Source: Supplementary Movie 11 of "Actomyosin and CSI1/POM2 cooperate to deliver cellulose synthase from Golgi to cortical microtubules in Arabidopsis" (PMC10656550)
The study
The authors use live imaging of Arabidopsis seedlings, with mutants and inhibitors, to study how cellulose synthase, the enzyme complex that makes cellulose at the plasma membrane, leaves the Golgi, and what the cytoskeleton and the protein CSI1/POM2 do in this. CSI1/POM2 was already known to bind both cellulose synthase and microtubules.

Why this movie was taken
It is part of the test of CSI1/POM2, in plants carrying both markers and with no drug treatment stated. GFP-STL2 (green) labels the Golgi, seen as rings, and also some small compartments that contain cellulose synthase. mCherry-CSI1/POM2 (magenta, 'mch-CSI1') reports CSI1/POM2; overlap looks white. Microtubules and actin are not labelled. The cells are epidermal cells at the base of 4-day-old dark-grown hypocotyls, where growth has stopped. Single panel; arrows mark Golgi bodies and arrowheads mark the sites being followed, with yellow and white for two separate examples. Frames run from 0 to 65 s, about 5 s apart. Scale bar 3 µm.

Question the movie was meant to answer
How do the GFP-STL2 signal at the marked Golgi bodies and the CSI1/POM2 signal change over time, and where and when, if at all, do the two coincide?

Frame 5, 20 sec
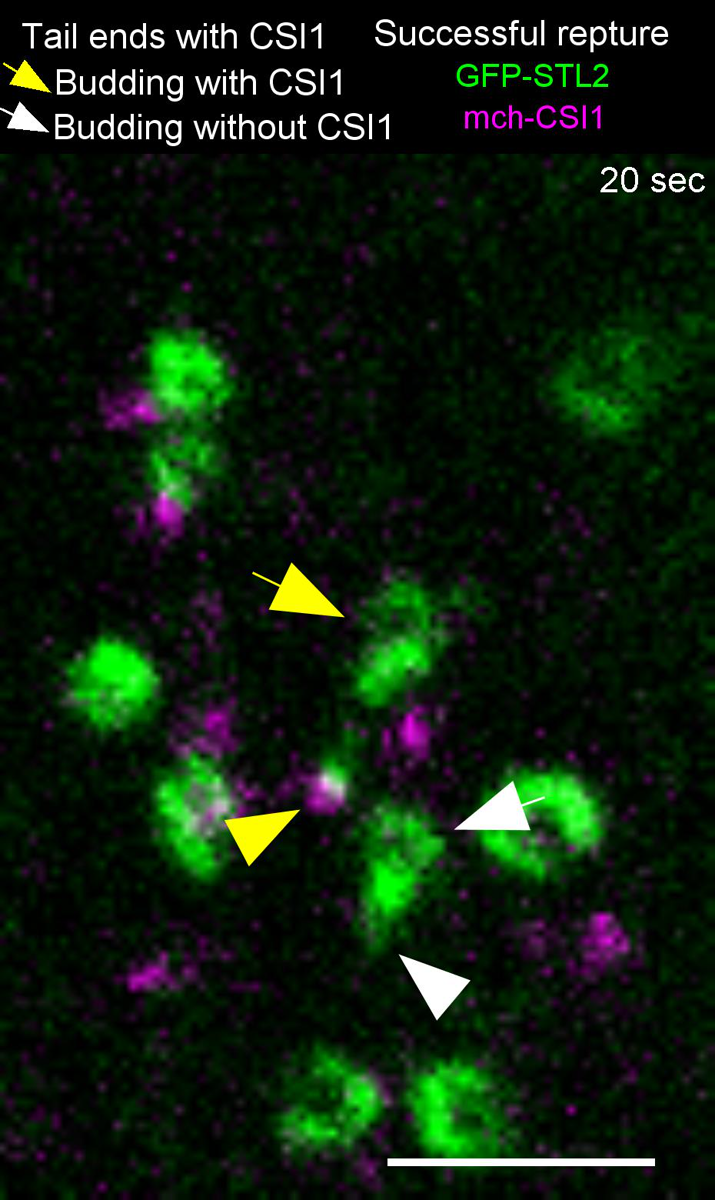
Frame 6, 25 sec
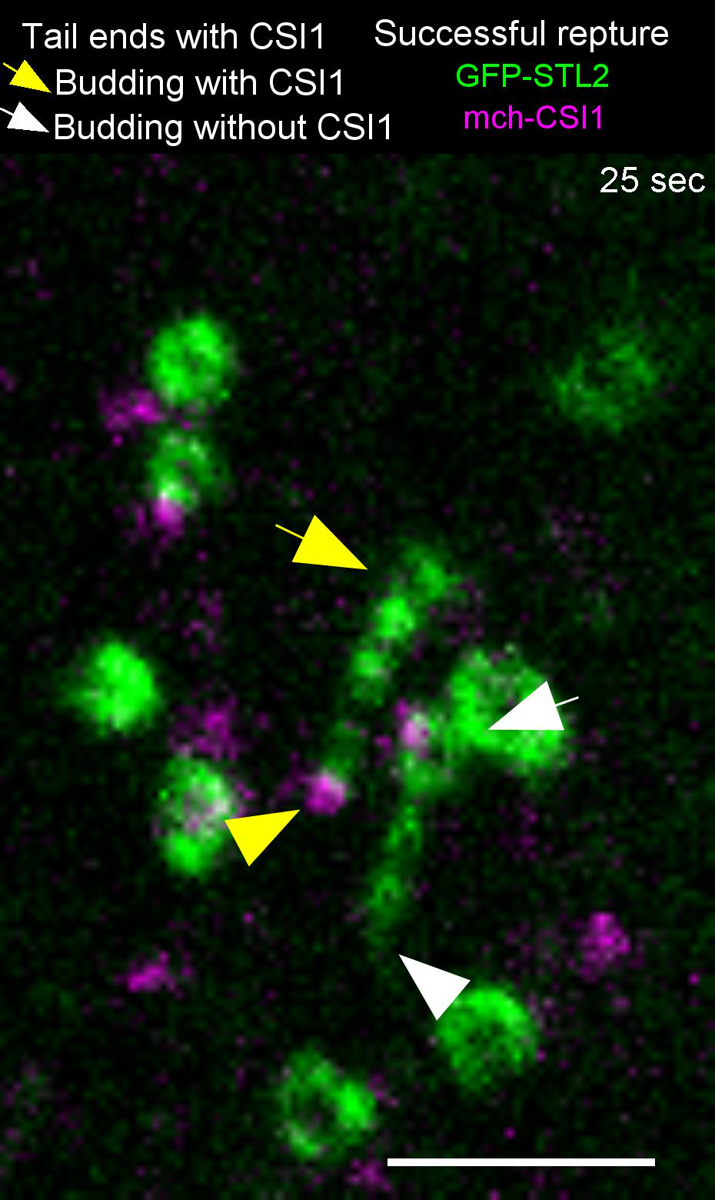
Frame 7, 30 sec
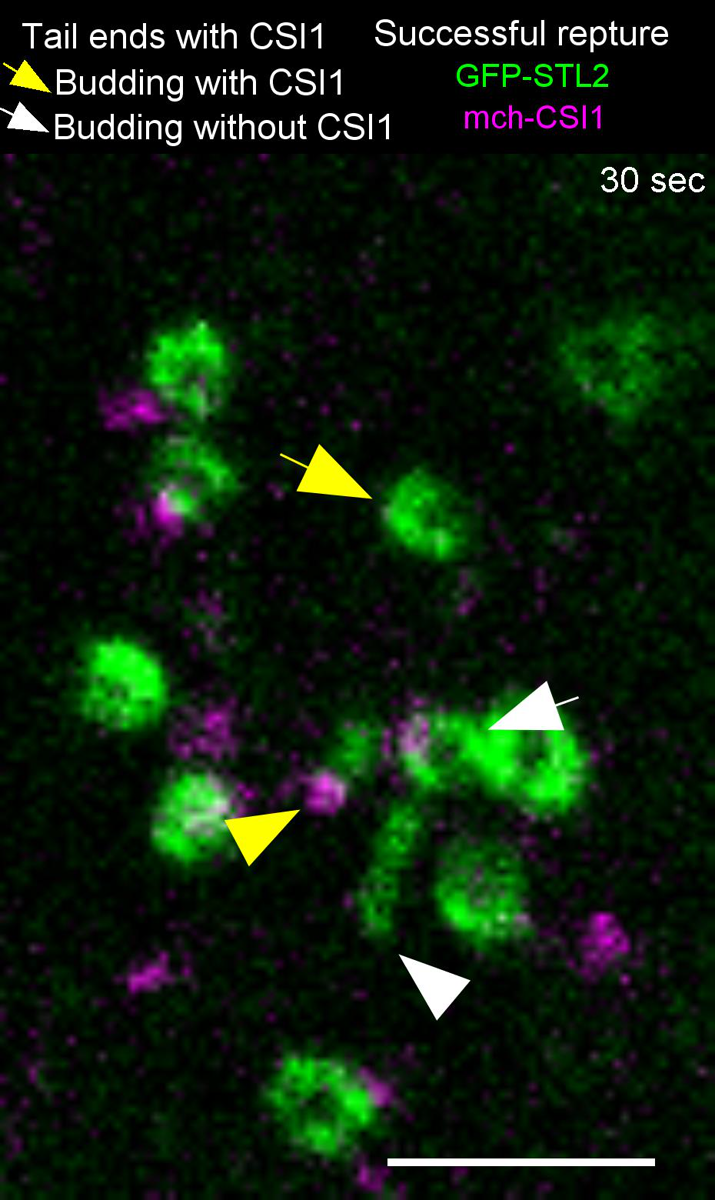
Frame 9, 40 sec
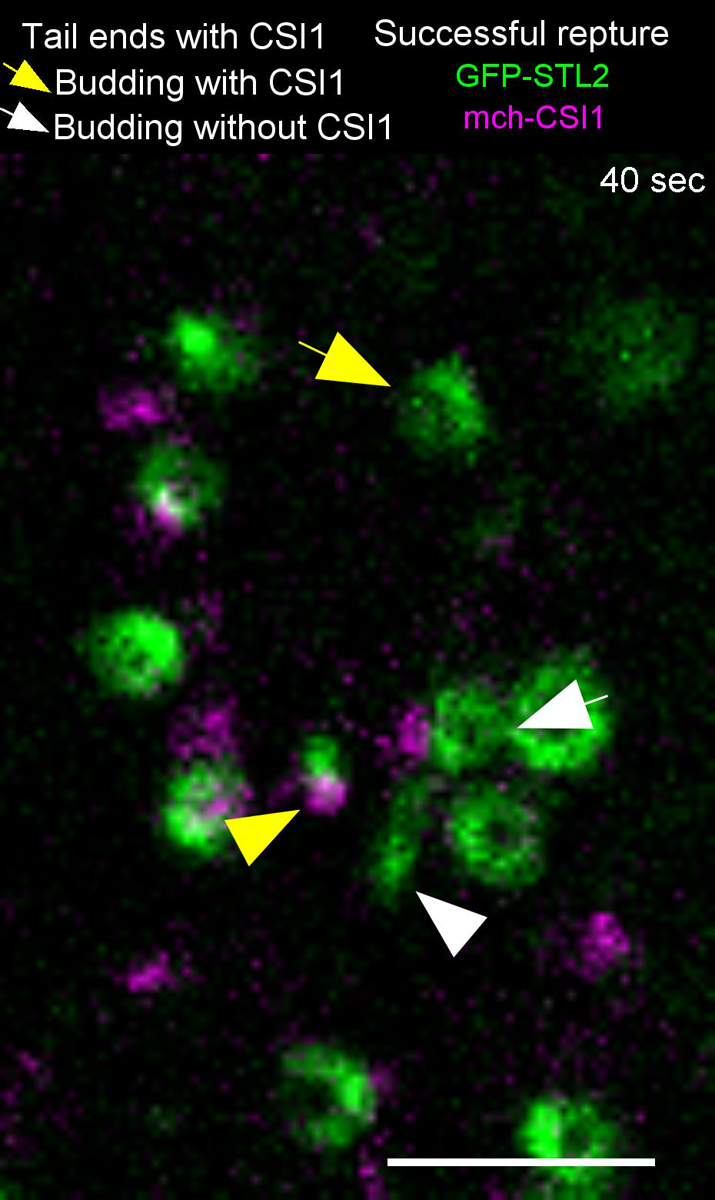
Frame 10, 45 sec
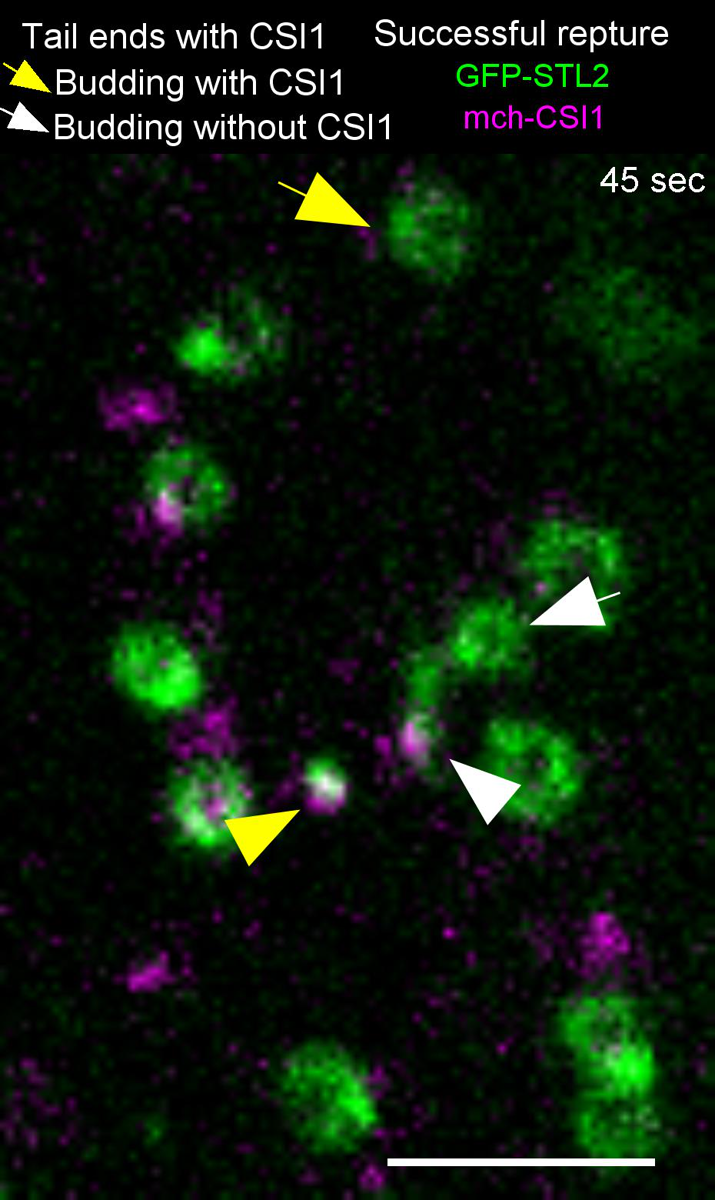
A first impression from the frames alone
A Golgi tail is held for about 15 s with no detectable CSI1/POM2, then the hold gives way. Frames: from 20 to 35 s the tip of the STL2 tail stays nearly in place while its Golgi body moves off and the tail lengthens to about 2 µm. No CSI1/POM2 is visible at the tip. By 40 s the tip has shifted, and by 45 s the old site is empty of STL2. Inference: some other, perhaps weaker, anchor holds Golgi-derived membrane. Candidates are an ER contact, a microtubule bound by another linker, an actin-linked site, or CSI1/POM2 below detection.

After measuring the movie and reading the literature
Golgi tail held briefly without visible CSI1
In one event, a thin membrane tail pulled from a plant Golgi body keeps its far end in place for about 15 seconds with no visible CSI1/POM2 there, then slips and ends up at a CSI1 spot; the paper itself shows and describes this event as stretching and sliding without CSI1.

Cellulose synthase can leave the Golgi in tails that are pulled out as the Golgi moves away and then break off. The question was whether one tail was held by something other than CSI1/POM2. What holds it cannot be tested here: no opened movie shows CSI1 together with microtubules, actin or ER.

The observation holds for this one event. The tip stays within about 0.2 µm from 20 to 35 s, slips about 0.45 µm by 40 s, and is about 1.4 µm further on, at a CSI1 spot, by 45 s (seen). Averaged over the hold, CSI1 at the tip is 3.9 grey levels, no more than at random sites of similar GFP (median 6.0); CSI1 spots read 88-149.

Three things weaken it. The Golgi pulled away strongly only between 20 and 25 s (by eye). Its upper part overlapped a CSI1 spot at 25-30 s. And six bright CSI1 spots have nearly identical pixel texture in every frame while the background changes; a Movie 12 spot does not behave so. I cannot say why, but faint CSI1 is not firmly excluded.

Two of four other movies show related behaviour. In Movie 12 a tail end without detected CSI1 stays put for 30 s (SD 0.06 µm), then retracts within about 8 s; its CSI1 signal averages 0.85 against 46 at a nearby spot. In a csi1-3 mutant a tail forms, but its tip creeps for about 8 s before collapsing within 2 s: a weaker hold. The paper's csi1-3 tails are short-lived too, which counts against a firm CSI1-free anchor. A weak attachment, probably to a microtubule, remains the best explanation at about 60% (inference); tail ends lie on or near microtubules in Movies 7 and 8.

Essentially all of this is in the paper. The text describes this very event as stretched without apparent CSI1, then sliding until it met CSI1. Figure 4 counts the group as 15% of events, shows the Movie 12 tail, and plots length, displacement and time. The Discussion proposes an uncharacterised microtubule protein, Supplementary Fig. 6 shows microtubules before CSI1 arrives, and the model says CSI1 only enhances anchoring.

What is unprinted is timing: Figure 4c skips 30-40 s, and 'slid' covers a roughly 15 s hold followed by a quick move. That refinement rests on one event. Beyond the source, the closest results opened are microtubule pausing of free compartments and Golgi-ER tethering.

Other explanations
1. CSI1 below detection or hidden by display processing, about 0.2. For: near-copied spots; csi1-3 holds are shorter and drift. Against: no excess at the tip in Movie 11 and almost none in Movie 12; csi1-3 tails still form.
2. No real anchor: viscous lag, a slack tail or a nearly parked Golgi, about 0.12. For: little Golgi movement from 25 to 40 s. Against: other tails collapse in 2-8 s.
3. ER or actin site, about 0.05. For: Golgi-ER tethering is known (PMC5853478). Against: tails lack the cis-Golgi marker SYP32 (Movie 3 legend). Untested here.
4. Tail pinned along its length at the upper CSI1 spot with a trailing free end, about 0.03. For: GFP overlap at 25-30 s. Against: little overlap at 35-40 s.

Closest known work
Nearest: PMC10656550 (source; opened): same event and same inference of a non-CSI1 factor at microtubules. Left over: it calls the motion sliding and does not time the hold.
PMC3952479 (opened, passages): small CESA compartments pause at cortical microtubules and CSI1 labels cortical ones but not Golgi; free compartments, not Golgi tails.
PMC5853478 (opened, passages): golgin AtCASP tethers Golgi to ER in optical-trap tests; whole Golgi bodies, not STL2 tails.
PMC7322076 (opened, no match for tether/anchor; abstract only): ER exit site capture by Golgi; different.

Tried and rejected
Repeated whole frames: rejected (frame differences 9-13). Stage drift: rejected (two static spots within 1 px). CSI1 bleaching: not seen, but that constancy exposed the near-copied spots. The first green control in a check probably fell on an arrowhead; redone with arrows masked. The Movie 12 tip CSI1 values in checks were taken about 25 px from the true tip; redone at the tracked tip and replaced. Movie 12 holding was first read from the authors' arrowheads, then re-measured from the image. High lag-1 magenta correlation in the tail region comes from the white arrowhead.

